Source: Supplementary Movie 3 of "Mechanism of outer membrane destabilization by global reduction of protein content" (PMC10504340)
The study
The authors study the outer membrane of the Gram-negative bacterium Escherichia coli. Its β-barrel proteins are assembled there by the BAM complex. A bamA mutation, E470K, lets cells live without the otherwise essential subunit BamD, and the authors compare such bamA E470K ΔbamD cells (called ΔbamD) with their bamA E470K parent.

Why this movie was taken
It tests how ΔbamD cells respond to repeated mechanical perturbation. Log-phase cells sit in a microfluidic flow cell at 37 °C, imaged with a 100X objective. The medium alternates between LB with 400 mM sorbitol (hyperosmotic shock, 1 min) and LB alone (recovery, 1 min), a 2 min period, with shocks starting at t = 0. Single greyscale panel, apparently phase contrast (cells dark, no fluorescent marker). The stated frame interval is 1 min, with 121 frames; the first frame is printed 0 min, but the last shows no clock. Scale bar 5 µm. The blurred round objects in the field are not identified by the paper.

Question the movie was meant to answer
What happens to individual ΔbamD cells during repeated osmotic shocks, and when?

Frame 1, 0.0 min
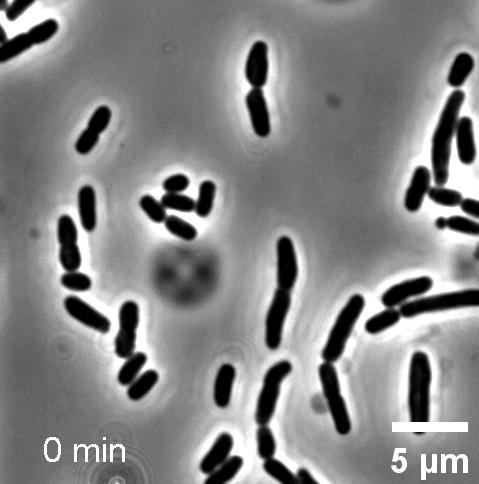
These are *E. coli* cells lacking BamD, kept alive by the bamA E470K mutation. Each has a three-layered envelope: an inner membrane, a thin peptidoglycan wall, and an outer membrane of lipopolysaccharide, lipid and β-barrel proteins inserted by BAM. Turgor stretches this envelope, and other work shows that the outer membrane shares the mechanical load with the wall (PMC8418109, PMC10469335). Sorbitol draws water out, shrinking the cytoplasm and relaxing the envelope; a return to LB lets water rush back and stretches it again. With a compromised assembly machine, the outer membrane probably carries fewer or poorly arranged β-barrels, so repeated cycling tests whether it can still bear load or will bleb, tear and let cells lyse.

At the start, nearly all cells are uniformly phase-dark with sharp edges, so they retain dense cytoplasm and have not lysed. Many are growing and dividing: several have mid-cell constrictions, and daughters remain end to end in pairs and short chains. Lengths range from under 2 to over 6 µm, and some cells are bent or unevenly wide. In the paper's agarose movies the parent grows as even rods while unshocked ΔbamD cells are bent and uneven, so this shape fault probably belongs to the mutant. One cell carries a small dark sphere at its pole, perhaps a minicell or a bleb. A fainter sphere about 1.2 µm wide already lies against the flank of the lower rod in the bent chain, so some blebbing may precede the shocks, unless it is a particle. No plasmolysis gap is evident yet.

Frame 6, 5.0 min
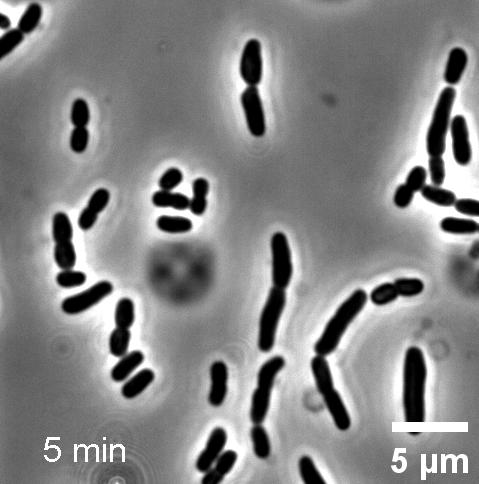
The cells have gone through their first clear shock and nearly all re-swelled. At 4 min they shorten together, about 13% in a well-aligned pair, and their interiors turn pale within dark rims; by 5 min they are long and uniformly dark again. Sorbitol probably pulled out water and relaxed the stretched envelope, then LB restored turgor. Because the paling reverses, it is not lysis. It probably reflects altered refractive index in cytoplasm and medium, so I cannot claim plasmolysis. Only one member of a short pair stays pale-centred, perhaps recovering slowly. A few cells pale faintly at 3 min but none shrinks clearly before 4 min, so sorbitol may have reached the field late.

Division continues: several cells now carry clear constrictions that persist after re-swelling, and the long tapered cell has marked off a short segment at its end. The long filament and several others disappear without ghosts, most likely washed away, and the polar sphere is also gone. The faint sphere on the flank of the chain's lower rod remains.

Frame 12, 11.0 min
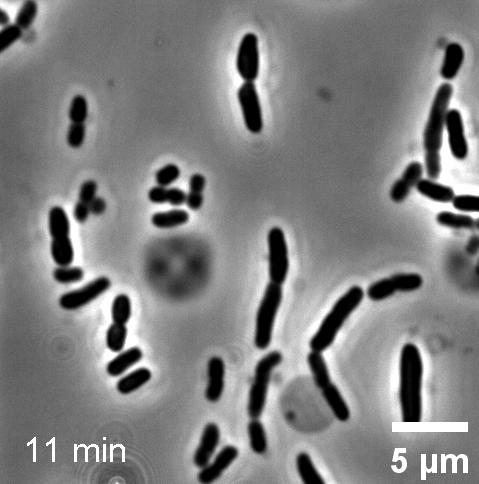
Osmotic response is collapsing across much of the population within a few cycles. At 6, 8 and 10 min many cells shrink and pale in sorbitol, then re-swell and darken in LB, so their inner membranes still hold back solute. Others responded at 4 min but no longer do: the bent cell, its small neighbours and one member of the uppermost left pair stay dark at 6 min, and the four-cell cluster, that pair's other member and several short cells stay dark from 8 min. By 10 min roughly two-thirds of the cells fail to respond. Most remain phase-dark, so if they leak, they keep large contents; in other work, hypo-osmotic downshock makes some *E. coli* lose GFP within seconds yet stay phase-dark (PMC3869158).

Some losses coincide with spherical outgrowths. A sphere appears on the chain near the field corner at 6 min, another beside the bent cell, and a third near a short pair's septum at 8 min. The lower cell of the bent chain still pales at 8 min; at 9 min a grey sac about 2.8 µm wide lies where the small sphere had been since the start, and the rod then stops responding. The sac reaches about 3.9 µm by 11 min, probably because cytoplasm entered it through torn wall, though its origin remains uncertain.

The long tapered cell turns grey, suggesting lost cytoplasm. The slow-recovering pair now stays dark in sorbitol, so its paleness may have been an early sign of failure.

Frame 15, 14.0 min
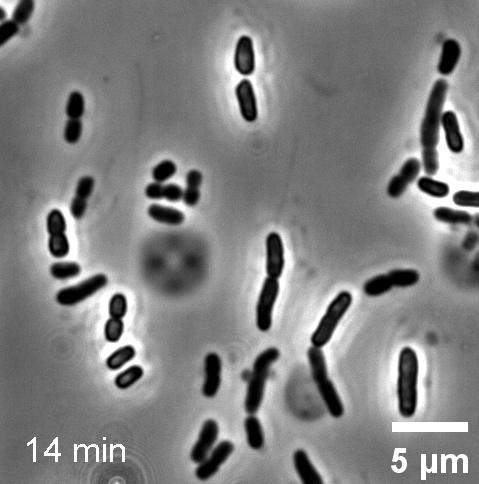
The large sac proves to be osmotically active: it deflates to a narrower, flattened shape in sorbitol at 12 and 14 min and refills to about 4 µm in LB at 13 min. A sealed membrane must therefore still hold solutes inside it. Its attached rod hardly changes, so loss of response in a rod need not mean a leaky inner membrane: if the sac and cytoplasm are continuous, the unwalled sac could absorb the volume change while the wall stays slack.

Blebbing is also affecting other cells. The bent cell beside this chain, already unresponsive, now has small spheres on opposite flanks, one becoming more distinct by 14 min. The short pair's sphere vanishes between 12 and 13 min as LB returns, having burst or detached; the pair remains a grey, unresponsive body.

The responders still shrink and pale in both shocks and recover between them, so their envelopes continue to bear load. The four-cell cluster remains unresponsive, and no further cell clearly joins the failures, so the first wave of loss has passed.

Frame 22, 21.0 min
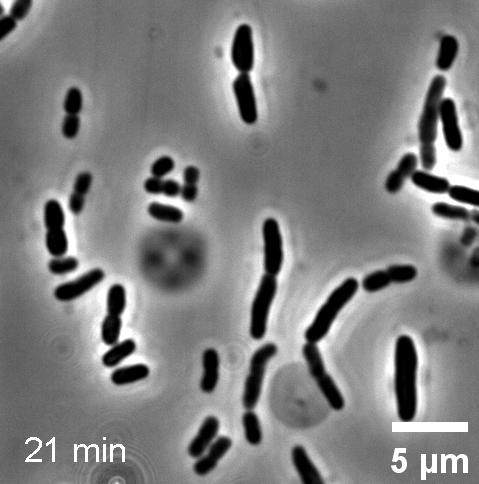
The population now holds two stable states: cells that cycle their turgor, and failed cells that remain in place without clearing. The responders shrink and pale at 16, 18 and 20 min, then re-swell and darken at 19 and 21 min, so their inner membranes still retain solute. However, their re-swollen lengths barely differ between 15 and 21 min. The same strain left unshocked on agarose doubles its cell area in about 30 min, so the stall is not simply a consequence of losing BamD; the shocks or the flow cell probably slow net growth. One short pair beside the unresponsive rods looks darker and longer at 20 min (about 3.8 µm) than at 18 min (about 3.1 µm), possibly a new failure, though one shock cannot settle it.

The sac keeps deflating and refilling, but now reaches about 4.5 µm in LB. Its membrane therefore remains sealed, and probably gains material or stretches further while its attached rod hardly changes. The bent cell's small flank sphere persists to 17 min and is gone by 18 min, having burst or detached while the cell body remains.

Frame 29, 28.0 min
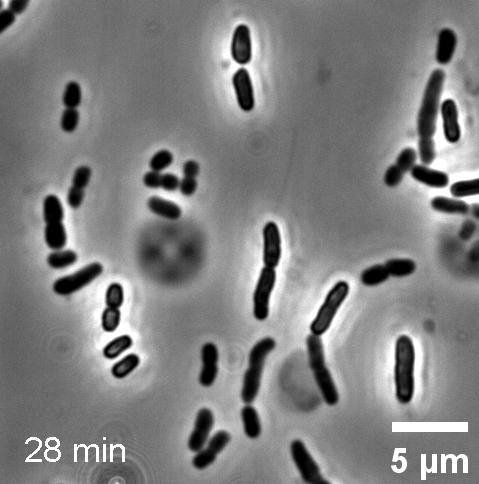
Failure is spreading cell by cell, while the remaining responders keep an intact osmotic barrier. The short pair I flagged at 20 min stays dark and full-length in every shock from 22 to 28 min, confirming its loss of response. In the chain beside the grey tapered cell, one rod still pales at 22 min but stays dark from 24 min onward, so it failed within about one cycle, with no visible bleb. Whether its inner membrane leaked or its wall was left slack cannot be told here.

The largest isolated cell still shortens by just over 20% in sorbitol, then regains its full length by 27 min without net growth, consistent with stalled elongation. The responder joined to the sac-bearing rod re-darkens unevenly from 23 to 27 min, perhaps because it is recovering more slowly.

The sac still deflates and refills to about 4.5 µm but no longer enlarges, so its membrane remains sealed. Dark particles change position within it, suggesting a fluid interior.

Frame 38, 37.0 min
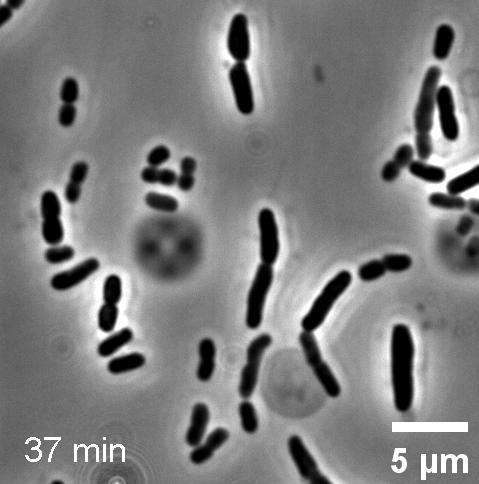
Failure now reaches three more responders, and each cell fails on its own. Of the two neighbouring short rods, one pales at 30 min but stays dark from 32 min; the other pales once more at 32 min and stays dark from 34 min. In the central end-to-end pair, the lower cell stops responding at 34 min while the upper still shrinks and pales at 36 min, so touching cells need not share the damage. All three re-swelled normally before failing and now stay near swollen length in sorbitol without visible blebs. Re-stretching in LB probably opened a small envelope breach, dissipating the solute gradient without emptying the cell.

Later leakage appears slower: the unresponsive rod near the four-cell cluster has turned greyer, suggesting gradual cytoplasmic loss. The large isolated cell still shortens by roughly a fifth in sorbitol, so its barrier holds.

The sac refills to about 4.6 µm by 37 min, scarcely wider than ten minutes earlier. It remains sealed, and its membrane has probably reached a steady area.

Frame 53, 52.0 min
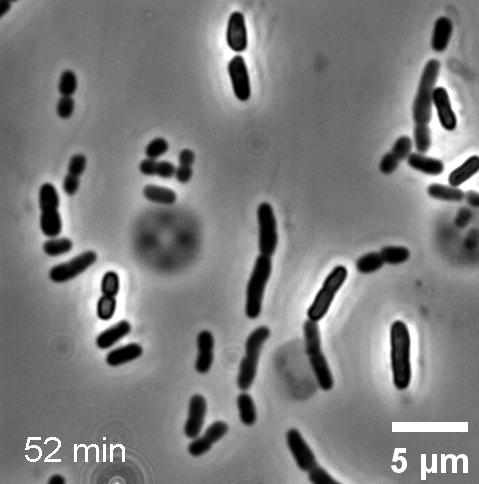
The surviving osmotic barriers are proving durable, with only one clear new failure. The upper cell of the central pair, whose partner stopped responding at 34 min, still draws in its free pole by about 0.5 µm at 48 min, but from 50 min stays dark and full-length in sorbitol. Its paling had faded over several shocks while its contraction stayed complete, so the barrier itself was lost within one cycle, and length is the safer sign of response. It outlasted its neighbour by 16 min, again showing that failure is cell-autonomous.

Remaining responders, including the large isolated cell, the uppermost pair and a short pair among failed rods, still shrink and pale at 50 and 52 min. The isolated cell shortens by just over a fifth, and its swollen length at 47 min matches 37 min, about 5.8 µm, so elongation remains stalled. A faint grey tag lies at its pole by about 41 min. The responder joined to the sac-bearing rod shows the same mid-cell waist in every shock without separating; its division is probably stalled too.

The sac refills to about 4.6 µm at 47 min and deflates in sorbitol, so it remains sealed, without clear further expansion.

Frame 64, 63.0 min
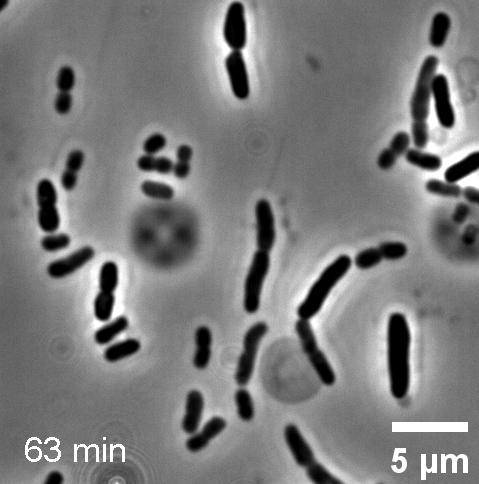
The remaining responders keep their osmotic barriers through this interval, and no cell newly fails. The large isolated cell, the uppermost pair, the short pair among failed rods and the responder joined to the sac-bearing rod shrink and pale in every shock through 62 min, re-swelling and darkening between. The large cell still shortens by over a fifth, as in earlier cycles, so turgor loss and recovery show little fatigue. Cells that failed early probably carried weaker envelopes from the start.

The faint grey tag at the large cell's pole persists. When sorbitol pulls the pole back at 56, 58, 60 and 62 min, the tag stays where it was and a gap opens between them; in LB the pole returns to it. It therefore looks more like a particle stuck to the surface than a bleb growing from the envelope.

The joined responder's waist nearly vanishes in LB, so it may be a local inward buckle in sorbitol, which weakens my claim of stalled division. As it lengthens it pushes aside the pole of its failed neighbour, so the two remain in contact.

The sac refills to roughly 4.4–4.5 µm and stays sealed, without further expansion.

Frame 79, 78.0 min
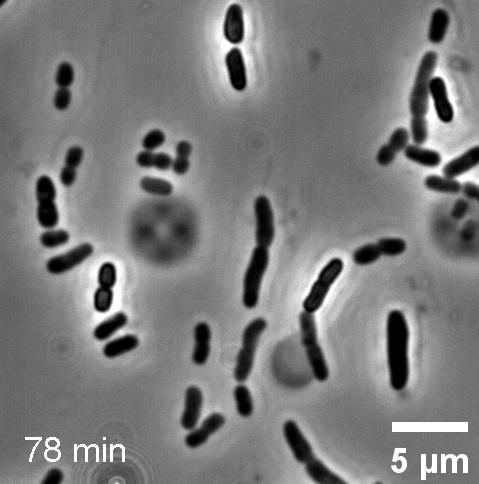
The large isolated cell, one of the most durable responders, has lost its osmotic response within a single cycle. It still shrinks and pales at 66 min, by just under a quarter, but from 68 min it stays dark and the same length in both media. That length, about 5.4 µm, is some 5% short of its last swollen length, which fits lost turgor: the wall is neither stretched in LB nor drawn in by sorbitol. Its last response was full, so an intact-looking barrier does not predict survival. Weak envelopes from the start therefore cannot explain every failure; chance or accumulating damage could also decide timing. The tag at its pole persists unchanged, so nothing visible links it to the failure. The cell keeps dense contents, so the breach probably passes small solutes rather than emptying it.

The rod at the field edge below the grey tapered cell pales through 70 min but stays dark from 72 min, another failure within one cycle, and turns steadily greyer from about 74 min, suggesting that it is losing contents.

The uppermost pair, the short pair and the sac-joined rod still respond. The sac refills to about 4.4 µm at 73 min, so it remains sealed.

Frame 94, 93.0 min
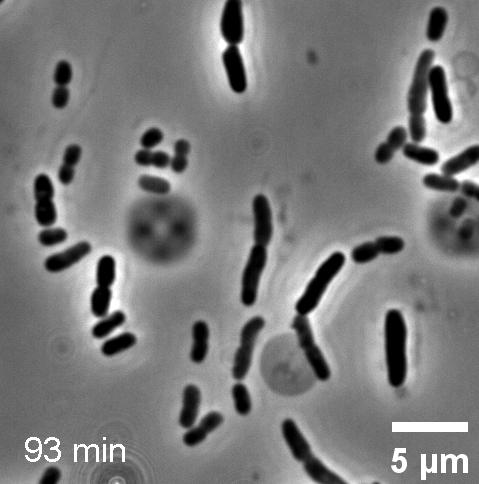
No responder newly fails over this interval; the remaining cells have now come through more than forty programmed shocks with their osmotic barriers working. The uppermost pair, the short pair and the sac-joined rod shrink and pale in sorbitol through 92 min. The rod flanking the grey tapered cell, which I had left off my recent lists, shortens by about a seventh in each shock but hardly pales by 90 min, so paling can fade while the barrier holds. All are dark and re-swollen at 83 and 93 min, and the short pair's swing in length is still about a fifth. The large isolated cell stays dark with no osmotic swing, so its loss of response looks permanent, yet it shows no sign of emptying.

The sac-bearing rod is still changing. From about 88 min a small dark nub sits on its flank near the pole touching the responder, perhaps a new bleb or a wall defect exposed by repeated pushing, though a stuck particle is possible. The sac refills to about 4.2 µm, slightly less than before, so its membrane remains sealed but it is slowly losing volume. Dark material inside changes position, consistent with fluid contents.

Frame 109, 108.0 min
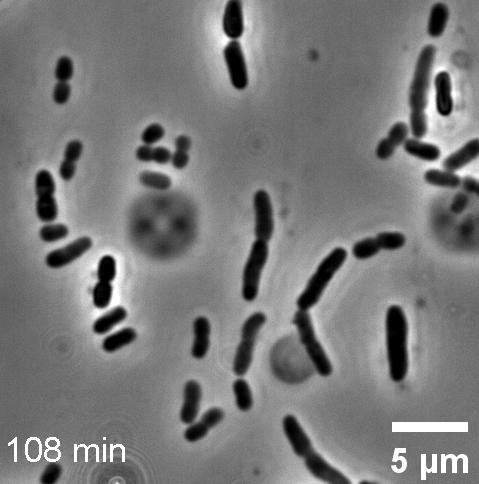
Failure has resumed after the quiet interval, and it again strikes cells singly. The responder joined to the sac-bearing rod re-swells at 93 min after its last contraction, but from 94 min it stays dark and near swollen length in sorbitol. In the uppermost pair, the lower cell still shrinks and pales at 102 min but is dark and full-length from 104 min, while its partner still shrinks and pales, so the lower cell has failed too. Each loss took a single cycle. Neither cell empties, which fits a small leak or slack wall rather than complete lysis.

The short pair still shortens in sorbitol, though its paling has faded. A small grey nub sits on the upper cell's flank near the waist from 96 min, and by 108 min another lies against the lower cell; either could be an early bleb or an adhering particle. The rod beside the grey tapered cell still shortens in every shock, by about a seventh without paling at 96–100 min, so length is the safer measure of its response.

The sac refills to about 4.1 µm at 103 min and deflates again, so it remains sealed.

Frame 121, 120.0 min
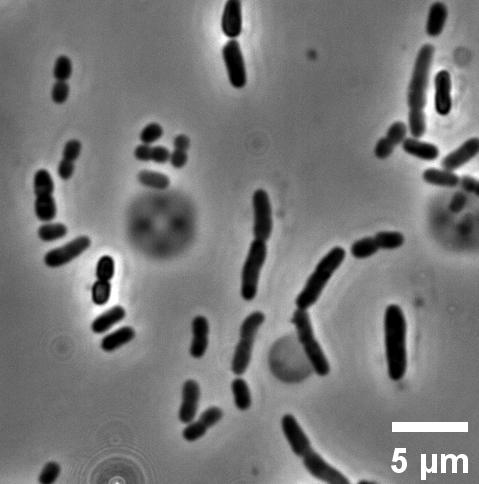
No further responder clearly fails, and the movie ends with about four cells still showing an osmotic barrier after some sixty programmed shocks. These are the upper cell of the uppermost pair, both cells of the short pair, and the rod beside the grey tapered cell, all still compact or pale-centred in sorbitol at 120 min. The uppermost pair's lower cell and the sac-joined rod stay dark and full-length in every shock, confirming their failure.

The short pair's lower cell pales strongly from 110 min despite the nub on its flank, so if that is a bleb, it has not breached the barrier. The sac still refills in LB at 113 and 119 min, to about 3.9–4.0 µm, and deflates to about 3.2 µm in sorbitol. It remains sealed, though it has kept shrinking slowly.

Across the movie, cells failed in an early wave and then mostly singly. Many stayed dark while others greyed slowly, and blebs were visible in only a few. That fits a mixture of fragile cells and chance damage to a weakened outer membrane. In the paper's agarose movies, unshocked ΔbamD cells can also pale and grow sacs while parent cells do not, which favours BamD loss as the source of the weakness, but no shocked parent is shown.

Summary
These E. coli lack BamD and depend on the bamA E470K mutation, so their outer membrane is probably weakened. In sorbitol, water leaves and the envelope relaxes; in LB, water returns and stretches it again. Responding cells shorten by about 13–23% and usually turn pale in sorbitol, then re-swell and darken. Nearly all did so in the first clear shock, at 4 min. Failure then came in a wave: roughly two-thirds of the cells had stopped responding by 10 min. Later failures were mostly single cells, each lost within one cycle, at about 20, 24, 32, 34, 50, 68, 72, 94 and 104 min. A membrane sac appeared beside one rod at 9 min, where a small sphere had sat from the start; it widened to about 4.5 µm by 21 min, held that size for half an hour, then shrank slowly to 3.9 µm, deflating and refilling with the medium throughout. Failed cells stayed in place without osmotic swings. Many remained dark, while others greyed slowly. About four cells still responded at 120 min.

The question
Individual ΔbamD cells apparently permanently lost their osmotic response, most of them between 6 and 10 min and the rest one by one until about 104 min. The movie answers this partly. At 14 min the early failures stay dark beside pale, shrunken responders; at 78 min the large isolated cell, which had swung by over a fifth until 66 min, no longer shrinks; at 120 min few responders remain. The authors' caption calls this lysis. Loss of response probably marks lysis or fatal leakage, and the greyed cells support loss of contents, but most cells never visibly burst; in other work some downshocked E. coli release GFP yet stay phase-dark (PMC3869158). Without a permeability dye or viability test, death is inferred. The paper's agarose movies help: the parent grew without visible blebs or paling, while unshocked ΔbamD cells grew but some paled, with sacs appearing at about 47 min. That favours BamD loss as the weakness, with shocks perhaps hastening failure, but a shocked parent and an unshocked flow cell are missing.

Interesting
The sac stays osmotically active from 10 min to the end. If it is roughly spherical, its volume about halves in sorbitol, as a sealed bag of solutes would. It could be cytoplasm held by inner membrane, or an outer-membrane bleb. I am confident that it is sealed, but not of its origin. Cytoplasmic GFP, markers for each membrane and a peptidoglycan label would tell.

Surviving responders barely elongate: the large isolated cell's swollen length is 5.8 µm at both 37 and 47 min, and the short pair gains only about 10% between 11 and 95 min. Unshocked ΔbamD cells on agarose doubled their area in about 30 min, so the stall is not inherent to the strain. In other work E. coli elongation continues through shocks up to about 100 mM but larger ones inhibit growth (PMC8418109), so the 400 mM shocks may explain it, or the flow cell may. I am fairly confident of the stall, not its cause. Compare shocked and unshocked ΔbamD and parent cells in the same flow cell, with a fluorescent D-amino acid to report wall synthesis.

Many early failures were short, constricted cells, and one grew a sphere near its septum, so division sites may be weak points. Confidence is low, because a constricted short pair survived to 120 min and a long, bent cell failed among the first. Track failure time against constriction in many cells, or block division with cephalexin.

